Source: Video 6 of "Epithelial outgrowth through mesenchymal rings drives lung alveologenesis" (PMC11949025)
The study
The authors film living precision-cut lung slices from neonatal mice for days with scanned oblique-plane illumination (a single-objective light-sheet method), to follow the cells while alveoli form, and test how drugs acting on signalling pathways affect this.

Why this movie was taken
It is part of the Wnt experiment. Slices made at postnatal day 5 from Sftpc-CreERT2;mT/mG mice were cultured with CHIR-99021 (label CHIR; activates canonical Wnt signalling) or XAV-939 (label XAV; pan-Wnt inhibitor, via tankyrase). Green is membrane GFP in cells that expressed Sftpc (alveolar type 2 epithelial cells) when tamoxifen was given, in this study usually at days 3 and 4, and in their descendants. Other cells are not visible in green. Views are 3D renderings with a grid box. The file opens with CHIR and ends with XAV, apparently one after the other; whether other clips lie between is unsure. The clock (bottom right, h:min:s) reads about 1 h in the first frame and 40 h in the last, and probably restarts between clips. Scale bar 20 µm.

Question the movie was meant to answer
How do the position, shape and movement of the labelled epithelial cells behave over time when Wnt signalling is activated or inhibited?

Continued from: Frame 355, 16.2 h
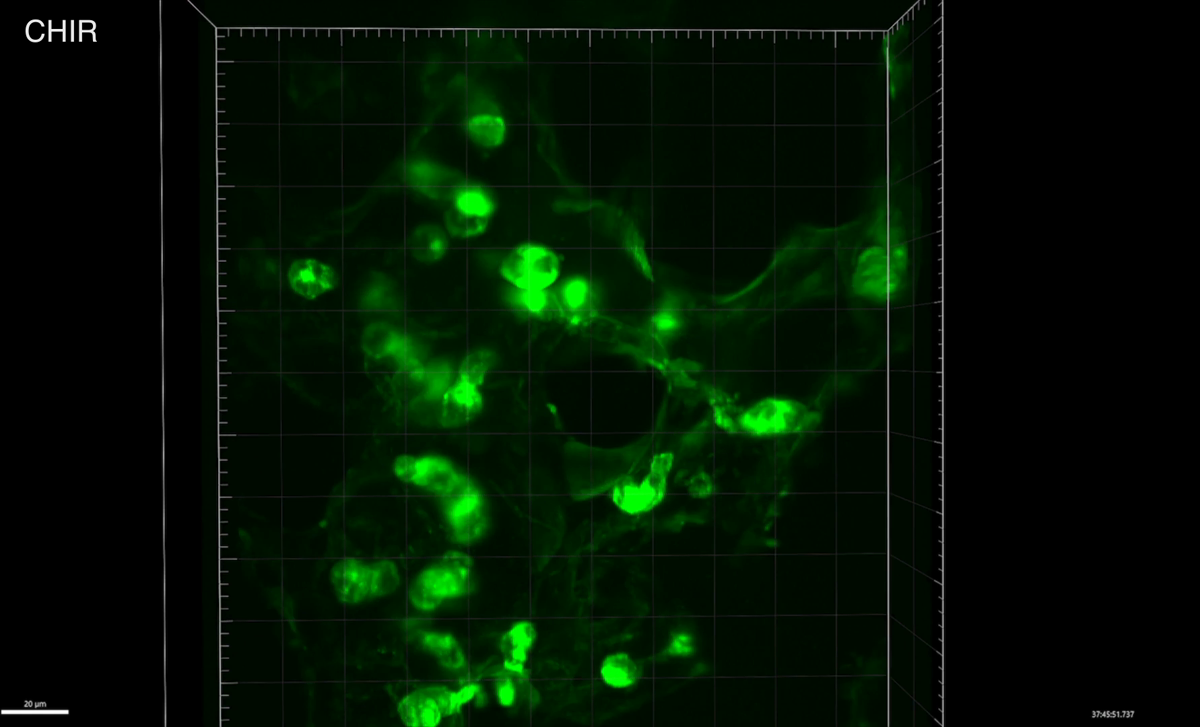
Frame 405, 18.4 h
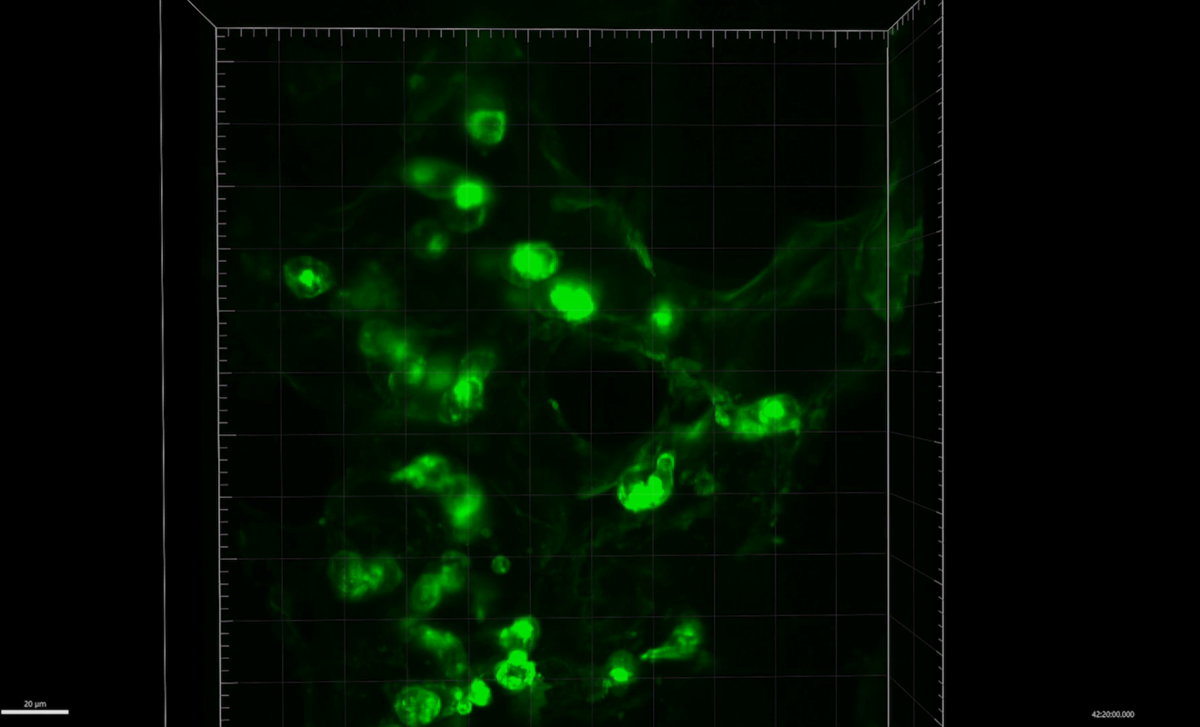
The alveolar epithelium is almost static for most of this interval by the clock (37.8 to about 42.1 h), with AT2-like cells keeping their places and neighbours. A thin sheet along the opening becomes clearer early on, then changes little.

Within the last quarter hour, many cells change appearance together. Two bodies beneath the opening's upper neighbours merge or drop out, leaving two compact cells; the rounded body on the far wall gives way to folded sheets; and a small ring appears near the lower cluster. The recognisable layout shows this is still the CHIR-treated slice, although the label has gone. Such a synchronous jump fits a change of depth or a break in recording, so the ring is not evidence of division, nor the lost body of death or flattening.

One lower cell now has a tapered tail toward its neighbour. A thin strand already linked the two before the jump, so this is more likely a newly sampled part of an existing shape than a protrusion being extended. Over roughly 41 h, CHIR-treated cells have shown no clear sustained migration.

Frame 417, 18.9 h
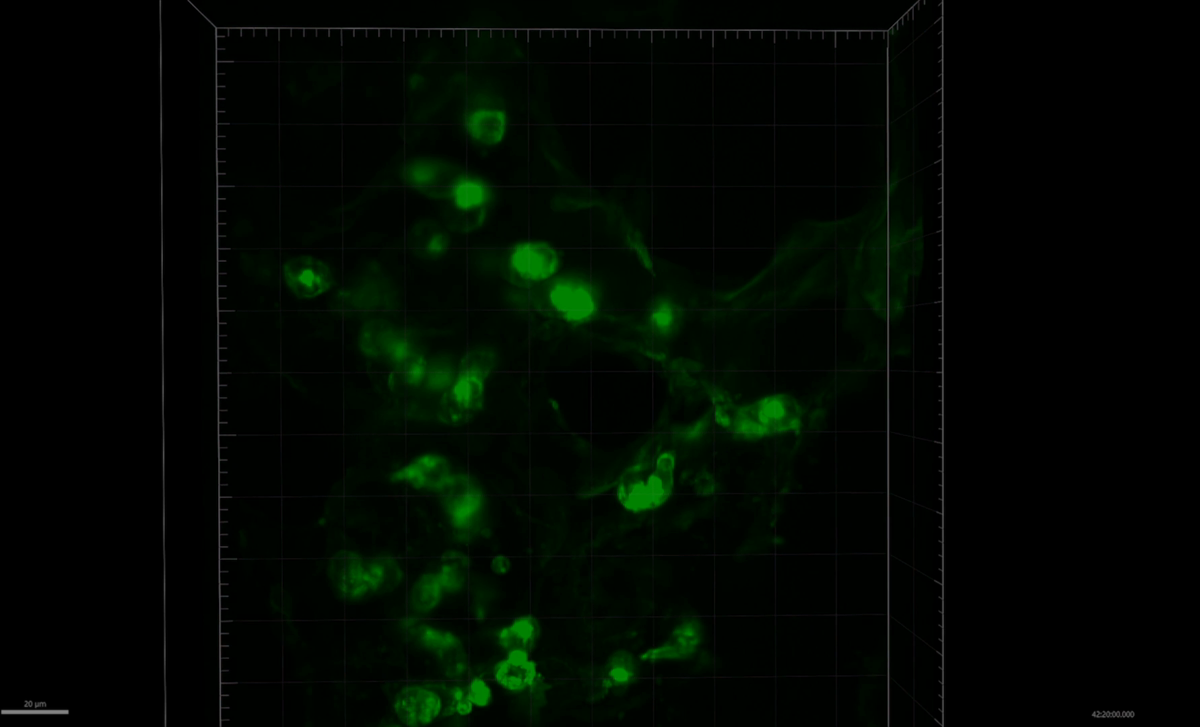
No biological time passes here: the clock stays at 42 h 20 min, and every AT2-like cell and thin sheet keeps its exact outline while the grid and scale bar dim with them. This is a fade-out of a held last image, so the dimming says nothing about GFP loss, bleaching or cell death, and the persistence of the tapered tail is no evidence that it is a stable protrusion.

The held image therefore serves as the CHIR endpoint. After about 41 h, the labelled epithelium still has compact, AT2-like cells, single or in small clusters, beside a sheet-lined opening. Maintained AT2 shape would fit the known effect of Wnt activation in other lung studies, but shape alone does not prove identity, and staying in place could equally be normal for these cells in culture. Only the comparison with XAV-treated cells can begin to separate these.

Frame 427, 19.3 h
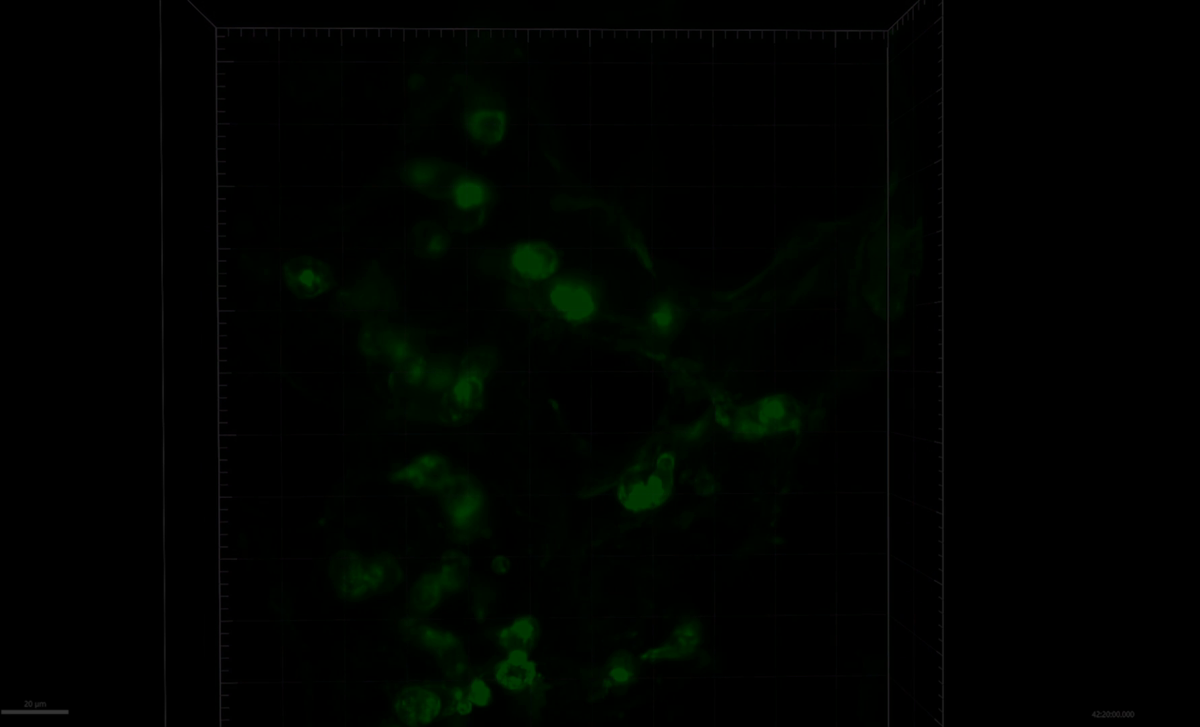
The epithelium does not change here: the clock still reads 42 h 20 min, and every AT2-like cell and thin sheet keeps its outline as the held CHIR image goes on fading with its grid and scale bar. The thin, probably AT1-like sheets disappear from view before the compact cells only because their membrane GFP signal was fainter to begin with, so this is not selective loss of flattened cells.

The CHIR endpoint therefore stands as described: compact cells, single or in small clusters, around a sheet-lined opening. What XAV should add is the opposite condition. By stabilising axin through tankyrase inhibition, it promotes β-catenin breakdown, and in other lung studies lowering Wnt activity favours conversion of AT2 cells to AT1. More spreading or different movement under XAV would suggest that Wnt matters for these behaviours, although one slice per drug, without an untreated control, could not show which drug caused the difference.

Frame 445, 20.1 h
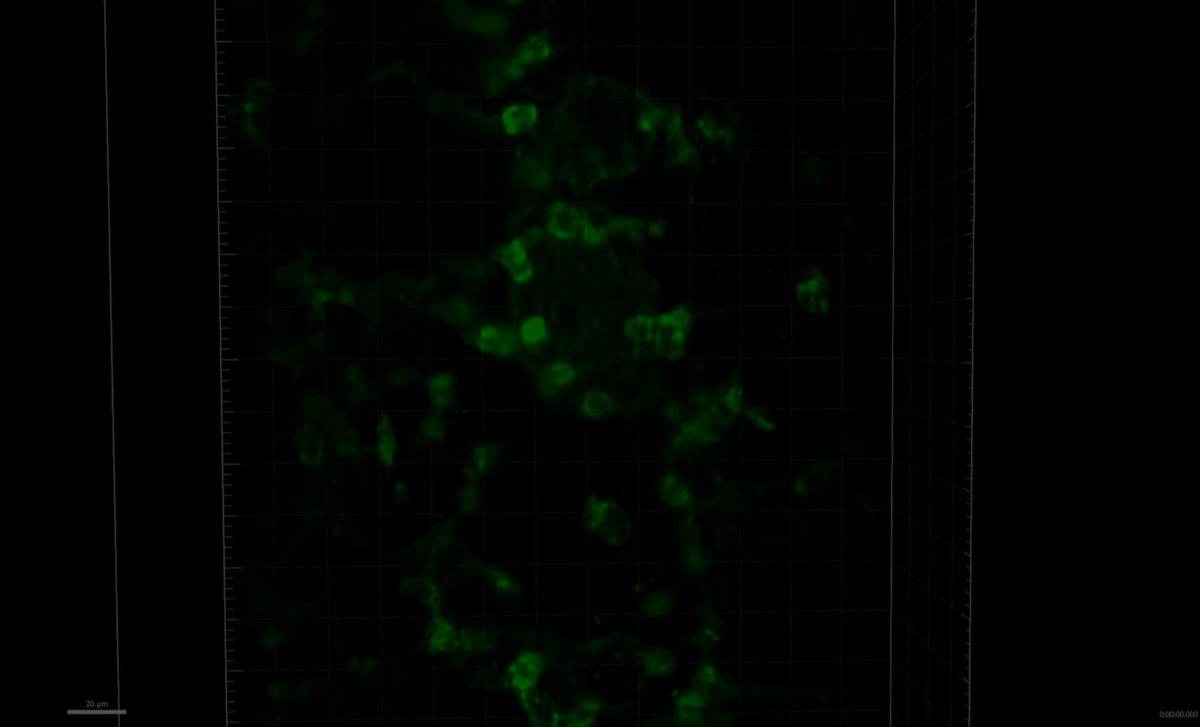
A different piece of neonatal lung now begins its own recording, with the clock at 0 h, so nothing here developed from the CHIR-treated cells. No treatment label is visible. This may be the XAV slice, but that remains to be confirmed.

Its epithelium already combines both shapes. Compact, AT2-like cells about 10 µm across sit singly or in short chains around a rounded space some 50–60 µm wide, and others border a similar space above it. Across both stretches a faint, finely streaked membrane veil, probably AT1-like cells lining an airspace wall and seen face-on, whereas the CHIR opening showed its sheets mostly edge-on. A cluster on the far margin has a folded, lobed outline, which could be several touching cells or one irregular cell.

Because this is time zero, the veil is more likely flattening that preceded imaging, or a different view, than a drug response. Wnt's influence must be judged from how these cells change next, not from differences between the two slices now.

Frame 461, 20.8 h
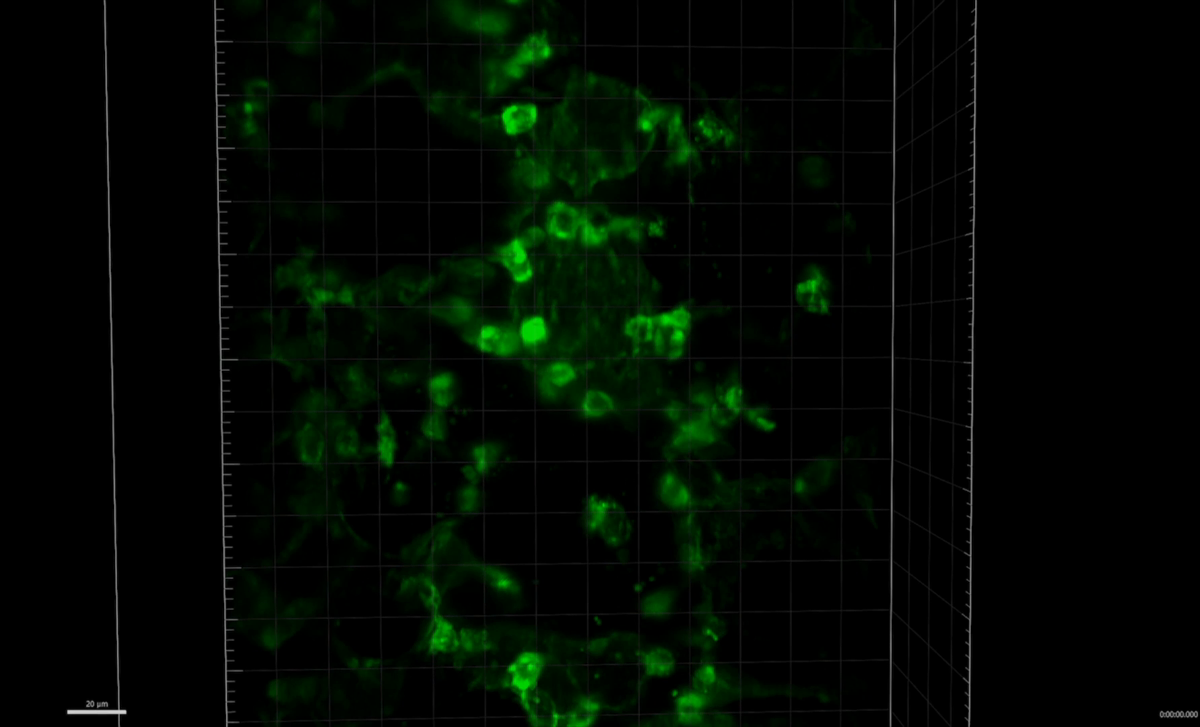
No biological time passes here: the clock stays at 0 h, and every AT2-like cell and membrane veil keeps its outline while the grid and scale bar brighten with them. This is a fade-in of a held first image, so the stronger GFP signal is not recombination, new expression or a drug response.

At full brightness, the starting state is easier to read. The finely streaked veils, probably AT1-like cells seen face-on, span both rounded spaces, and the upper one has a distinct, partly scalloped margin. Flattened epithelium was therefore already extensive before any change could be followed. Membrane partitions inside the lobed cluster on the far margin now favour several touching cells over one irregular cell, perhaps sister AT2 cells, though their lineage is unknown. A few other cells look granular or ragged, through membrane folding or possibly slicing damage, so these features cannot later be counted as effects of Wnt inhibition, if this is the XAV slice.

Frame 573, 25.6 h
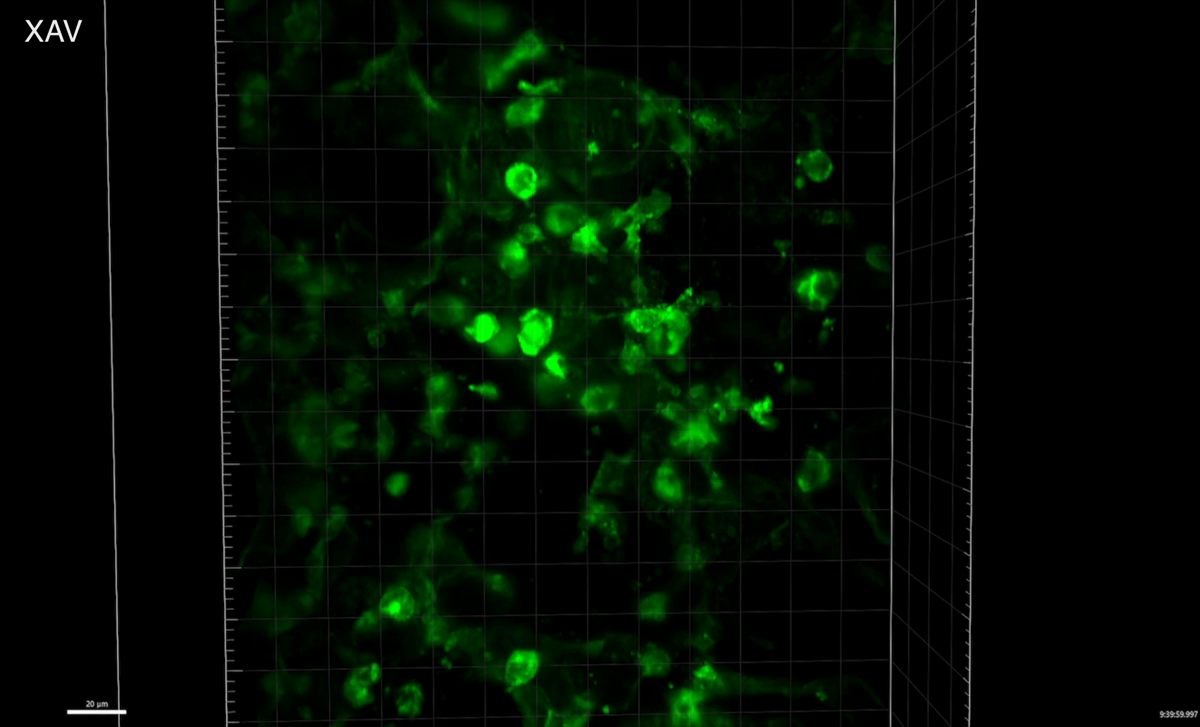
The XAV label now confirms that this is the Wnt-inhibited slice, and over 9.7 h by the clock its epithelium becomes more rounded and ragged rather than flatter. Left of the lower airspace, a compact bright AT2-like cell about 9 by 11 µm becomes an oval of about 11 by 16 µm. Most of this comes between about 2 and 4.5 h, as a second rounded profile appears at its lower edge, and the size then nearly levels off. An overlapping neighbour coming into view fits this best, though swelling or rotation is possible; no division is shown. The cell beside it becomes rounder.

The lobed cluster gains a lacy, beaded extension from about 4–5 h, which then lengthens. Exploratory protrusion or stressed, blebbing membrane are both possible.

Many other changes come in several small steps shared by cells across the field, largest in the first five hours, so the slice probably drifted in depth. The bright ring between the two airspaces was first a blurred body in the same place, so it has not migrated there. The veils' streaks sharpen, then fade, and the upper margin is lost, so loss of AT1-like cells is not established. None of this is yet attributable to Wnt inhibition.

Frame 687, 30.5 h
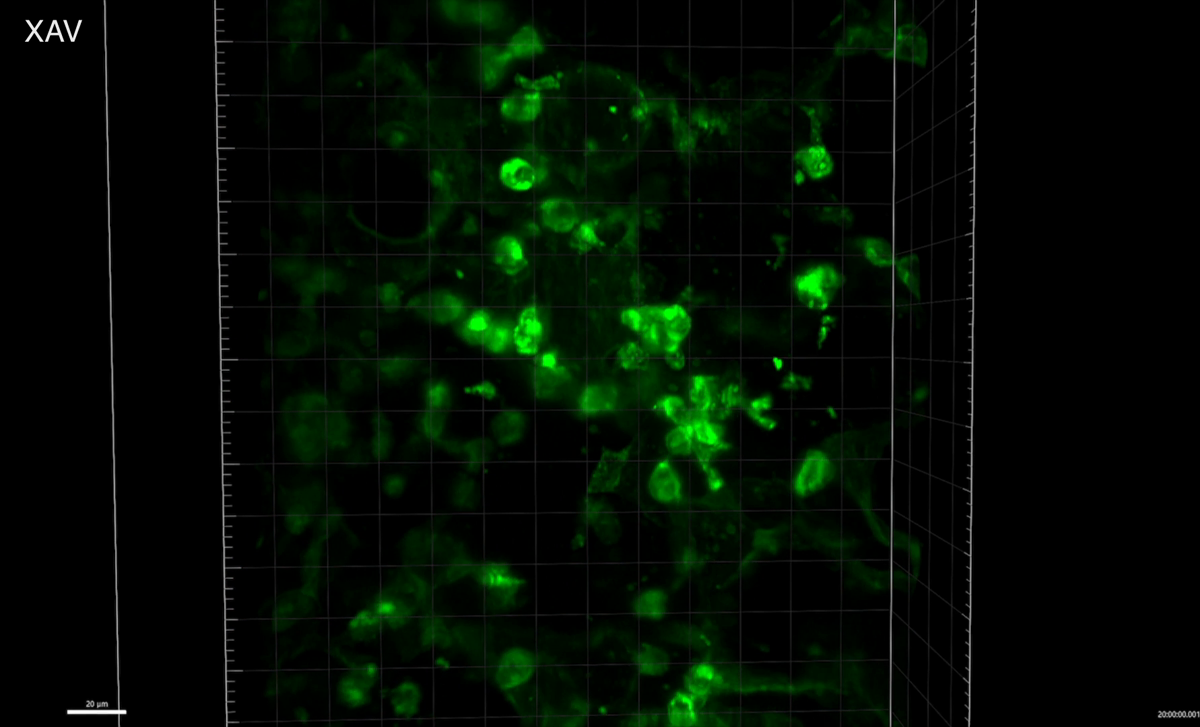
Under XAV, the epithelium keeps its arrangement over these 10.3 h by the clock (9.7 to 20.0 h): most AT2-like cells keep their neighbours and shift only about 2 µm, largely together. No clear division or migration along the walls appears.

The lobed cluster loses its lacy extension within roughly the first three hours, leaving compact, distinct lobes. Retraction is possible, but the beaded membrane above the cluster disappears over the same period, so depth drift may explain both. Over those same hours another cluster below it brightens and resolves into several rounded lobes and a thin stalk with a bulbous end, probably touching cells coming into view. Neither a lasting protrusion nor progressive blebbing is supported. The enlarged oval AT2-like cell likewise narrows and becomes spotted, so its earlier growth did not continue.

Below these cells, one rounded cell appears, sharpens into a ring, then fades over several hours, fitting passage through the sampled depth better than birth and death. Thin, probably AT1-like sheets become clearer elsewhere, including a curved margin around the upper airspace. That weakens any suggestion of AT1-like cell loss, but new flattening under XAV is not shown.

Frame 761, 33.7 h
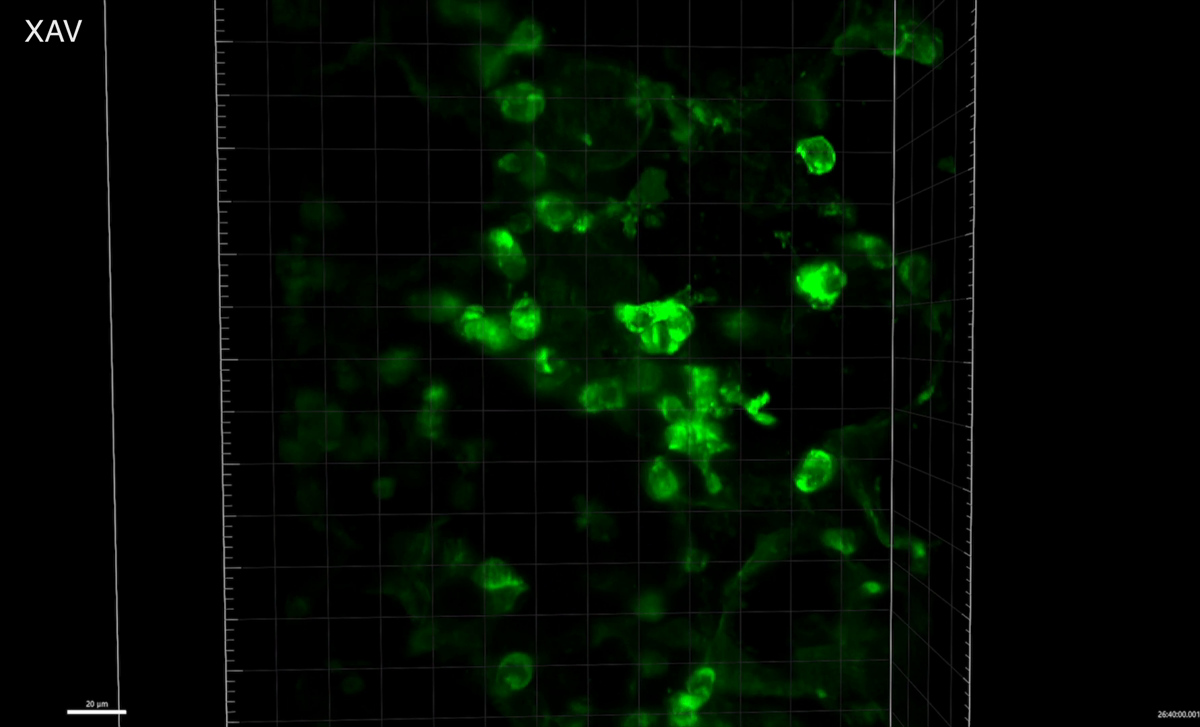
Under XAV, the epithelium keeps its overall arrangement over these 6.7 h by the clock (20.0 to 26.7 h): AT2-like cells mostly hold their places and neighbours, with no clear division or sustained migration.

The gradual change is in the flattened lining. A thin curved sheet, probably AT1-like, comes to outline much of a rounded airspace about 50 µm wide below the clusters, mainly in the first three to four hours, and a small veil patch emerges near the upper airspace. Spreading is possible, but parts of the curve were already faintly present while other cells fade, so drift through the sampled depth explains this at least as well. Meanwhile a granular cell near the far margin brightens and its membrane outline becomes clearer, which weakens damage as the reason for its rough look.

The epithelium is then almost unchanged until the very last time point, when many cells alter at once: the bright ring cell between the airspaces dims to a faint profile, the oval cell left of the lobed cluster shortens from about 18 to 13 µm, small fragments vanish, and the lobed cluster looks rounder. Cells do not change so widely and so suddenly by themselves, so this single frame probably samples a different depth and shows neither death nor contraction.

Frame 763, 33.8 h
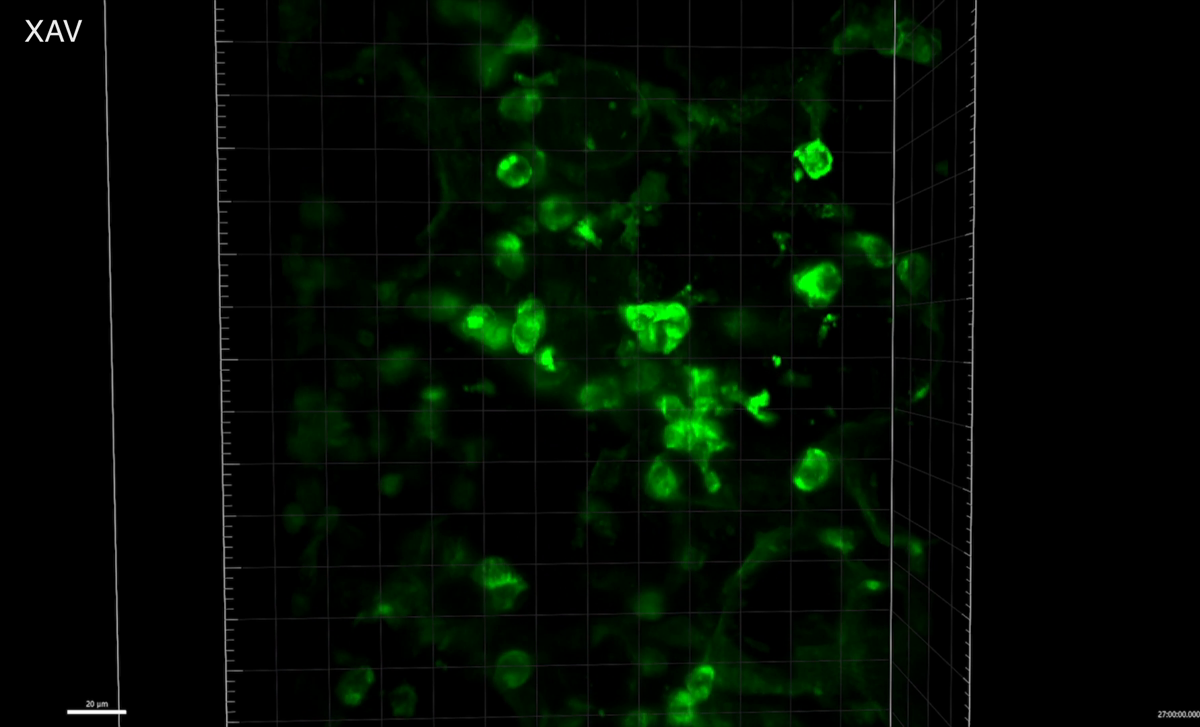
Under XAV, the epithelium returns over these 20 minutes (26:40 to 27:00 by the clock) almost exactly to the state it had just before the last sudden change. The bright membrane ring with two dense patches left of the upper airspace is back in place of the faint profile. The small fragments and the rounded profiles near the lower edge are back as well, and so is the small body touching the angular cell near the far margin. Nothing here is a new cell, a bleb or a migration.

Such a complete reversal within one step means that the altered frame was a brief excursion in the depth sampled, or in registration, rather than a response to Wnt inhibition. It also shows that a faint profile is not evidence of a dying cell.

The oval cell left of the lobed cluster regains its length, from about 13 back to 18 µm, as its paler upper part and rounder lower part both come into view. It had not truly contracted, and it is not elongating to divide. Two overlapping cells are likely. The lobed cluster and the curved, probably AT1-like lining stay in place, so spreading is not shown.

